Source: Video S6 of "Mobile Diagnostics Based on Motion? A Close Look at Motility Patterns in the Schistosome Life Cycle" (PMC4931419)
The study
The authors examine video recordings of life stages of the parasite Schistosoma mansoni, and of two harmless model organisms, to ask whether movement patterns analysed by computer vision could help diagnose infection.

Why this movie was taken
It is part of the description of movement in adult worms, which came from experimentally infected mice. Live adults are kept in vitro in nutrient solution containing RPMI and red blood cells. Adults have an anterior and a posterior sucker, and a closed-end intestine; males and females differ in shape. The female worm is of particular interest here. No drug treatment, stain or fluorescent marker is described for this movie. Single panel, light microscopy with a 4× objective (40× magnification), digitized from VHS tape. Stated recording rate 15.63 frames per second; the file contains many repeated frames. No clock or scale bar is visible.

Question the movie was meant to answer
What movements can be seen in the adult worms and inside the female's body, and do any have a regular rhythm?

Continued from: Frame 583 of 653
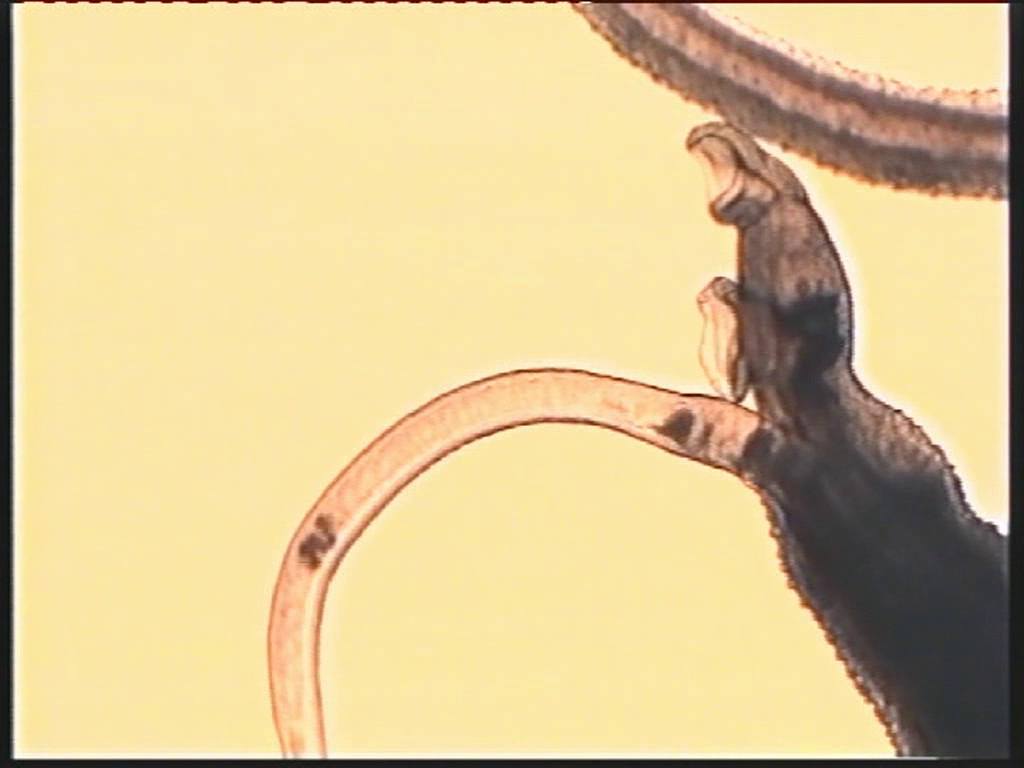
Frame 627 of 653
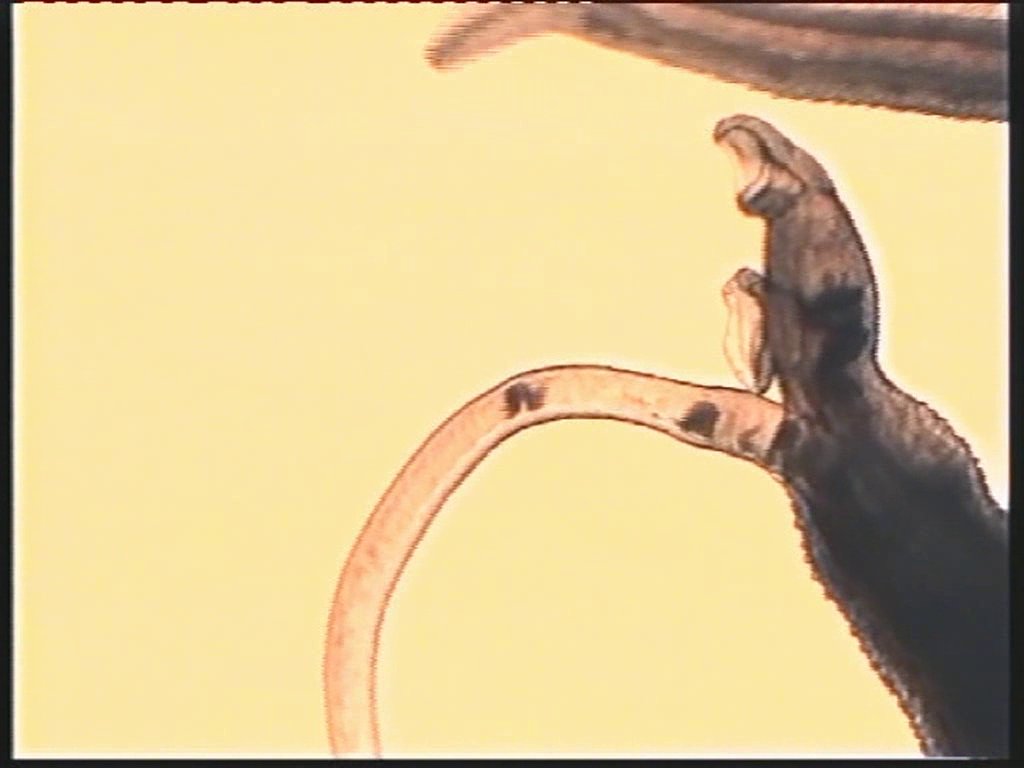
The female sends her merged gut bolus backward, from the far side of her loop almost to its crest, reversing the route of the earlier forward passages. It starts slowly, speeds up later and stays compact, continuing the backward sweep that gathered it. Her loop shifts far less than the bolus travels, so bending cannot explain it. Reverse peristalsis is the likely driver, although no constriction is resolved. This long return is strong support for two-way mixing in a blind gut, and argues further against an egg on its way out of the uterus.

The dark block nearest her exit tapers forward and rounds up about four times without leaving, roughly every 12 frames (0.8 s at the stated rate), probably because the gut wall squeezes it locally. The changes are small, but they keep the beat seen before and do not change pace as the bolus approaches, so this pulsing looks separate from the long transport.

Her far limb swings gently toward the male's trunk, possibly the start of another curl, while he keeps his hold. The neighbour straightens, lifts clear of his head without pulling it, and brings its tail back into view.

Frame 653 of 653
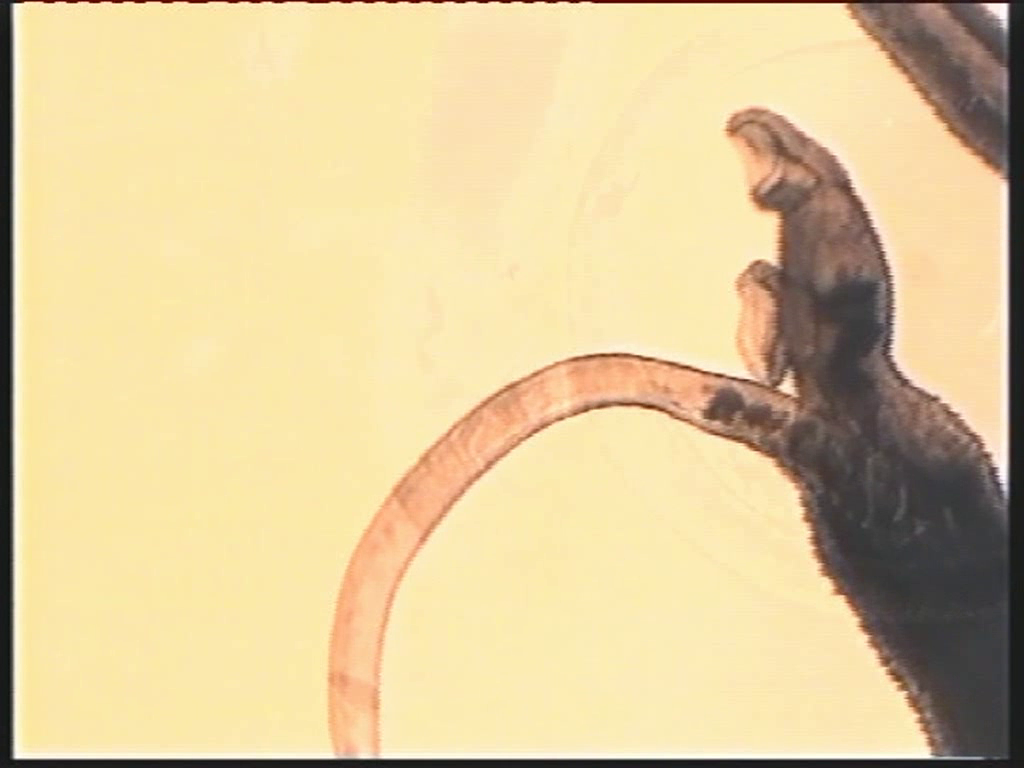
The female completes the return trip: her gut bolus runs back over the crest of her loop and down to the dark block at her exit from the male. It moves slowly at first, then quickly through the middle of the interval. It draws out, comes to lie beside the block and merges into a lumpy cluster. Her loop shifts only slightly, so this is internal transport, probably reverse peristalsis, although no moving constriction is resolved. Contents that apparently left this region and came back strengthen the case for mixing in a blind gut. Their brief side-by-side position might reflect her two gut branches.

The male keeps his grip, open mouth and pigment front, while the neighbour hooks its tail and swings away without pulling him. Faint bars at the end come from a fade into another scene, not new gut contents.

Overall, the female's curls and two-way gut transport recur too few times to establish a rhythm. The foremost block's steady pulsing through the earlier intervals is the exception, and it can no longer be followed once the bolus merges with it.

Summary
A male *Schistosoma mansoni* appears to hold a female in his gynecophoral canal without visible sucker attachment, while her front end moves freely. Taking the stated frame rate at face value, her body muscle curls and reopens this part several times (about 0–14 s), reaches or overlaps the male's trunk again by 22 s (frame 347), and abruptly unbends near 32 s (frames 493–505). During that unbending, the part between her exit and her crest shortens by about a quarter and thickens, then stretches out partly again. Several early shifts, around frames 83 and 135–141, were probably stage movements.

Inside her, pigmented material, probably ingested and partly digested blood, leaves the region near her exit from the male and travels headward (from about frame 233 to 347, 7 s). A second, fainter portion starts about 8 s after the first (frame 357 on). Near her ventral sucker, contents advance, retreat and split (22–32 s). A backward sweep then starts near the sucker, collects the scattered clumps and returns them to the dark blocks at her exit (about frames 525–649, 8 s). Gut peristalsis in both directions probably mixes the meal in this blind gut, although no travelling constriction is resolved. Nothing is expelled. Meanwhile the foremost dark block pulses in place.

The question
The movie answers this. It clearly shows whole-body movements: the female's curling, unbending and shortening (frames 1–51, 141–211, 429–505), the male's small leans and sustained hold, and the neighbouring worm's repeated tail hooking. It also clearly shows internal transport in the female, headward in frames 233–347 and in reverse in 525–649, with mixing between. Identifying this as peristalsis is an inference.

One movement has a regular rhythm. The foremost gut block near her exit tapers forward and rounds up about every 11 frames in frames 347–489 and about every 12 in 507–627, or 0.7–0.8 s if the stated frame rate holds. Eight pulses can be counted in frames 349–423, while the block just behind it keeps its place. Whether it pulses as steadily earlier is unclear. The slower events show no established rhythm: two headward passages give only one interval, and the curls differ in size and duration. Stage shifts, focus changes, lost views and repeated frames limit absolute timing.

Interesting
1. The foremost block pulses in rhythm yet stays put, while small portions leave its region and one bolus returns there (frames 233–263, 347–489, 525–649). The pulsing end could be a reservoir that churns contents and only sometimes releases them, perhaps pinched by gut wall or by the male's fold. The pulsing and the transport are well supported; a reservoir is moderately likely. Fluorescent dextran in the meal, filmed faster in paired and separated females, would test both ideas.

2. The male's pigment keeps a sharp front edge while hers travels. A sphincter-like closure, slower male gut activity or mere opacity could explain this. Confidence in a sex difference is low, with one male. Labelled meals and higher-resolution imaging of several males and females would test it.

3. The female's head repeatedly returns to the male's trunk, and when she unbends she shortens and the pair recoils (frames 141–347, 493–505). Her curls might involve contact sensing, and the shortening could be a withdrawal response, or both could simply follow from being anchored. Contact is uncertain because the worms may overlap. Two-angle filming, comparing paired with unpaired females and touching the head gently, could distinguish these.

